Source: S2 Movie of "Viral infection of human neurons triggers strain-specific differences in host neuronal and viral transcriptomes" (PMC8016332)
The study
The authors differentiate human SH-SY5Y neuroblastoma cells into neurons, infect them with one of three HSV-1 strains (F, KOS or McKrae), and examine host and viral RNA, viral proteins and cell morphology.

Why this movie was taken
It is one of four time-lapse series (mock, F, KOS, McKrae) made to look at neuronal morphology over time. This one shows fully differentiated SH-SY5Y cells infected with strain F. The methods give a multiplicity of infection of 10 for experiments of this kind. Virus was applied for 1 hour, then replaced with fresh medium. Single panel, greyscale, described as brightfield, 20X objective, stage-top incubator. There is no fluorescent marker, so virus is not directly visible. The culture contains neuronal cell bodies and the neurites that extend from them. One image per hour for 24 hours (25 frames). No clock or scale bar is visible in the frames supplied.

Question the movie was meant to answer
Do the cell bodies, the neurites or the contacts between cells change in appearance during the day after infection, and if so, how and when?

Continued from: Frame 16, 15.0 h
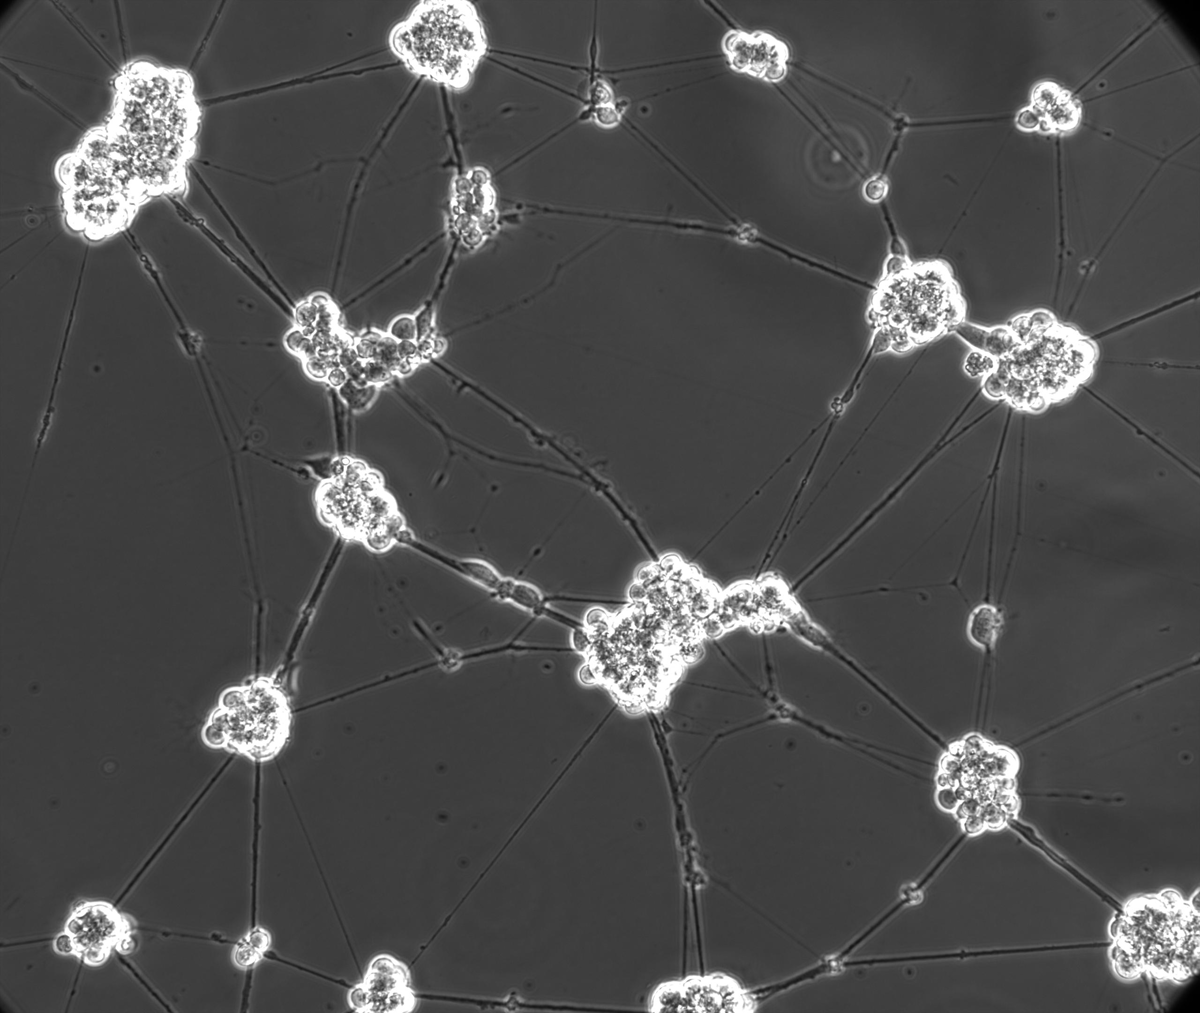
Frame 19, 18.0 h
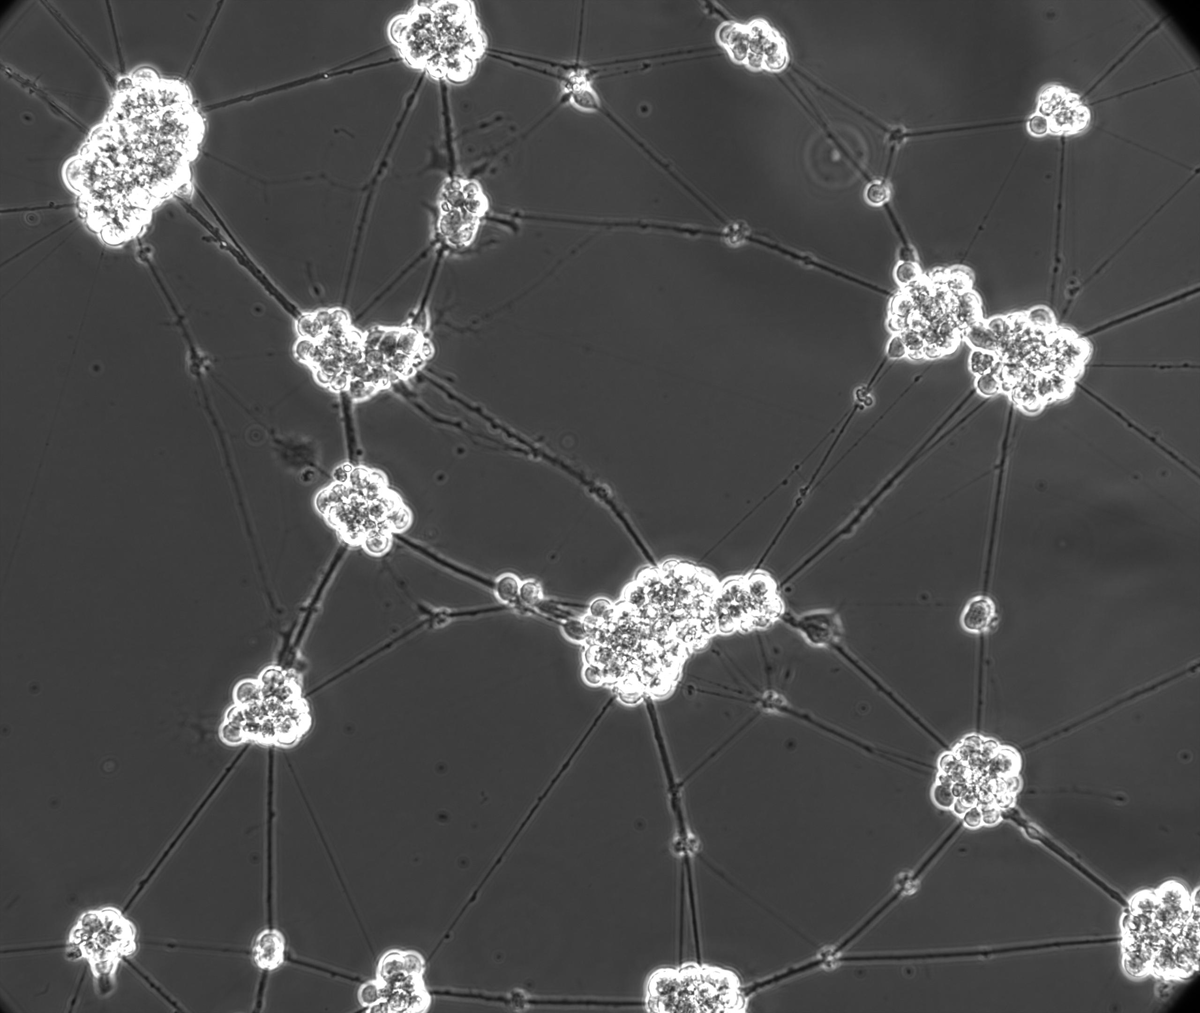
The merged clusters are still rounding, but much of the change is now in the tethers and in cells left on them. The upper-left mass loses its waist and is nearly oval by 17 h, the V-shaped aggregate shortens, and the right-hand pair closes its gap. Two elongated cells on the bridge to the central mass are both spheres by 18 h, so late rounding continues.

The free-ended neurite below the upper-left mass pulls back by 16 h and is gone by 17 h, supporting lost anchorage and retraction. Forked strands above the lone right-hand cell zip into one trunk by 17–18 h.

As the central mass draws in its right tail, it leaves behind a dark, angular soma on a thin stalk, still tethered at both ends, so it may simply be contracting late. Another dark cell, left of centre, leaves its cluster as a spindle by 16 h, then blurs. It could be spreading out, dying or drifting out of focus; without a viability marker, this is open. Most somata remain bright-edged, without widespread lysis.

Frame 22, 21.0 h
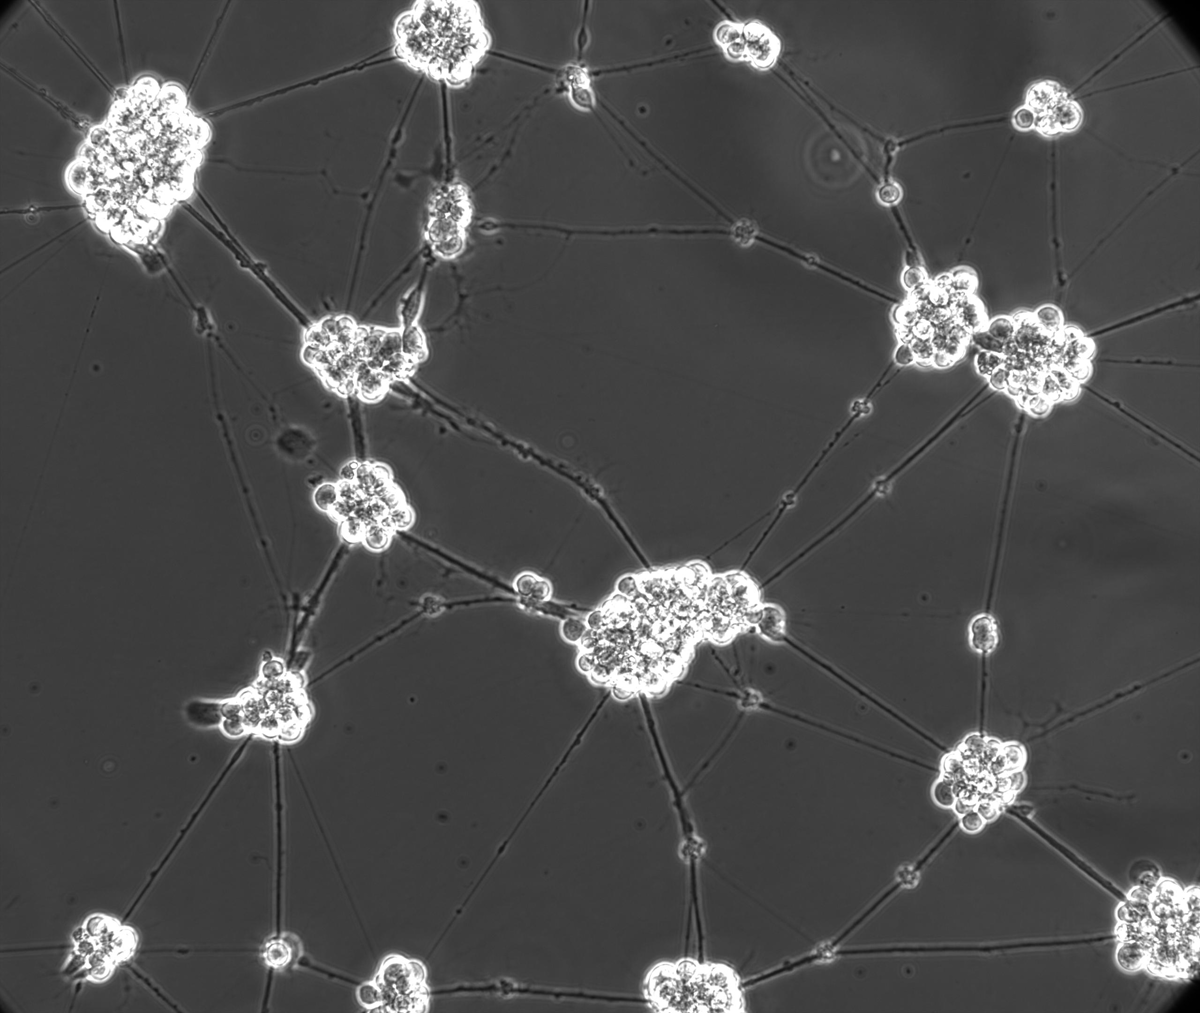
The network has nearly finished contracting, so most changes are now in single cells. The dark soma trailing the central mass elongates along its tether at 19 h, shortens by 20 h and sits rounded against the mass by 21 h, the behaviour of a late-contracting cell with working tension. The two-lobed cluster fills its notch slightly, while a bright, spindle-shaped cell stretches along its upper tether by 20 h.

A few cells do the opposite and probably spread. At the lower-left cluster, fine threads are followed by a dark wedge at 20 h and a broad, flat profile by 21 h. A dark cell emerges below the upper-left mass from 19 h. The spindle-shaped cell of an upper isolated pair has a thin process with a forked tip by 20 h, and thin branched strands appear beside the small oval cluster, although loosened older strands could look alike. Spreading needs substrate grip, so some cells probably keep or regain it.

Clusters look more berry-like, as somata bulge separately; contacts may be loosening, although blebbing or swelling could look similar, and fusion remains unlikely. A smooth, dim dome appears on the lower-right cluster at 20 h, perhaps a bleb, a leaky cell or one out of focus. Most trunks persist, but swellings are clearer on several, from stalled cargo, cytoskeletal breakdown, tension or migrating somata.

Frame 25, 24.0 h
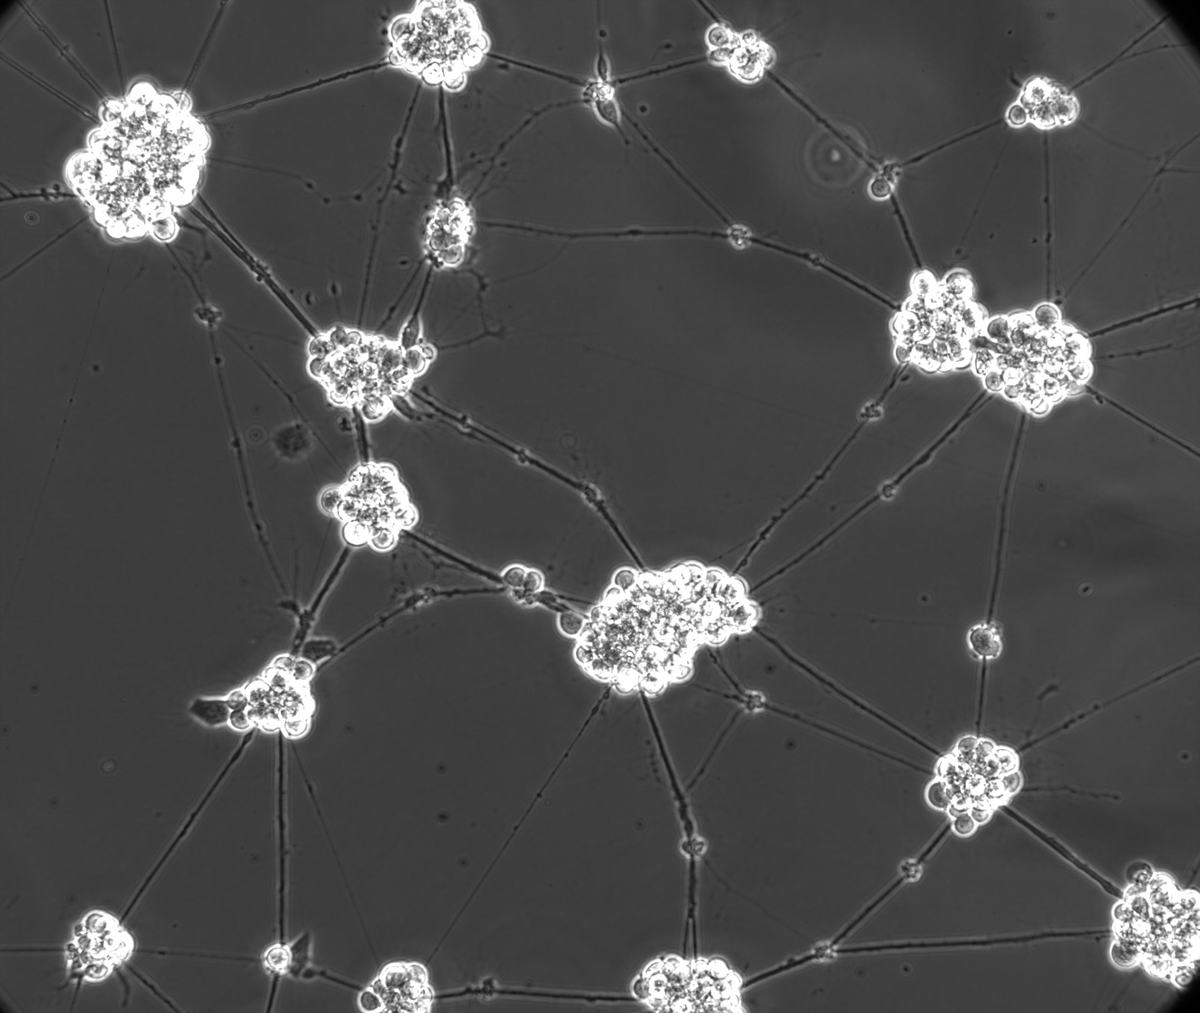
The network has reached a near-stable, contracted state, and the remaining changes are in the last cells and side strands. The spindle-shaped cell above the two-lobed cluster shortens sharply by 22 h, and the central mass takes in its trailing soma by 24 h. The oval body on the right-hand tether becomes rounder by 23 h. Neurites keep consolidating: the ragged trunk into the central mass becomes a thinner strand with discrete beads. Swellings persist, but these trunks still appear to carry tension.

A few flattened cells keep changing shape, which favours living, spreading cells over dying ones. The dark cell below the upper-left mass shifts along its margin by 22 h, leaving only thin branched processes in view by 23–24 h. The flat cell at the lower-left cluster stays angular but alters its outline, and a dark, rounded body beside the lone round cell at the bottom opens into a pointed triangle by 24 h. They may be less infected, later infected or non-neuronal; no marker tells. The smooth, dim dome on the lower-right cluster gains a clearer rim but remains unexplained.

By 24 h, cell bodies, neurites and contacts are all remodelled without evident widespread lysis. Mock neurons at the same age remain spread, still move and keep their mesh, so this outcome is tied to infection rather than to culture or imaging alone.

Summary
Neuronal shape depends on a balance between actomyosin tension and the adhesions and microtubule-filled neurites that resist it. At 0 h, spread somata, loose clusters and a fine neurite mesh show that balance. From 1 to 3 h the neurons contracted and gaps in clusters closed. By 6 h many somata had rounded while main neurites still anchored them, and from 8 to 10 h clusters became balls and most lagging cells rounded. By 12 h tethers had drawn neighbouring clusters into contact, and by 15–18 h these had merged while parallel neurites zipped into trunks. From 21 to 24 h the network was nearly stable, with lobed clusters of distinct somata joined by taut, beaded trunks, while a few cells flattened or put out processes.

Probably substrate grip weakened before cell-cell adhesion, so tension gathered the cells instead of releasing them. In other work, HSV-1 makes fibroblasts round up and break cell contacts (PMC10317221), and two of its tegument proteins sit at focal adhesions and help keep infected cells attached (PMC5215335). Here contacts between somata mostly hold. Neither virus nor force was measured.

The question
Yes, all three change. Cell bodies contract by 3 h, many round by 6 h, and nearly all are rounded by 12–18 h. Neurite area falls by about a quarter by 6 h and by half by 12 h, then levels off near 40% of its start from about 15 h; surviving trunks straighten, bundle and carry swellings. Contacts between cells tighten: clusters compact by 8–10 h, touch by 12 h and merge by 15–18 h. Many neurite contacts are lost; synapses cannot be judged.

The movie shows how and when appearance changes, best at 0, 6, 12 and 24 h. The companion mock series supports infection as the cause: mock clusters compact slowly, but somata stay spread and neurite area does not fall over 24 h. KOS- and McKrae-infected neurons contract, round and lose about half their neurite area. Each series is one field, and infection is unlabelled, so the viral step responsible stays unknown.

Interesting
1. Contraction begins by 1–3 h, before most progeny production in other work, and the mock neurons show no comparable retraction. Entry signalling or early viral proteins could trigger it. In fibroblasts, a mutant that cannot assemble progeny still causes rounding (PMC10317221). I am confident of the timing, not the trigger. Compare UV-inactivated virus and virus with a polymerase inhibitor, and add a myosin II inhibitor to test tension.

2. Thick trunks outlast fine branches and still appear to bear tension at 24 h. Bundling or stable microtubules might protect them, though some branches merged rather than died. I am confident of the selective survival, less so of the reason. Label single neurons sparsely, and stain acetylated tubulin and axonal and dendritic markers.

3. Rounding is staggered and not quite universal despite the expected high multiplicity: two isolated bodies round by 6 h, a lone neuron is oval only by 12 h, and from 19 h a few dark, angular cells change outline beside clusters as if spreading. Differentiation state, infection timing, non-neuronal identity or escape from infection could explain them; I am unsure which. Combine a fluorescent-reporter virus with a viability dye and a neuronal marker, and track single cells.

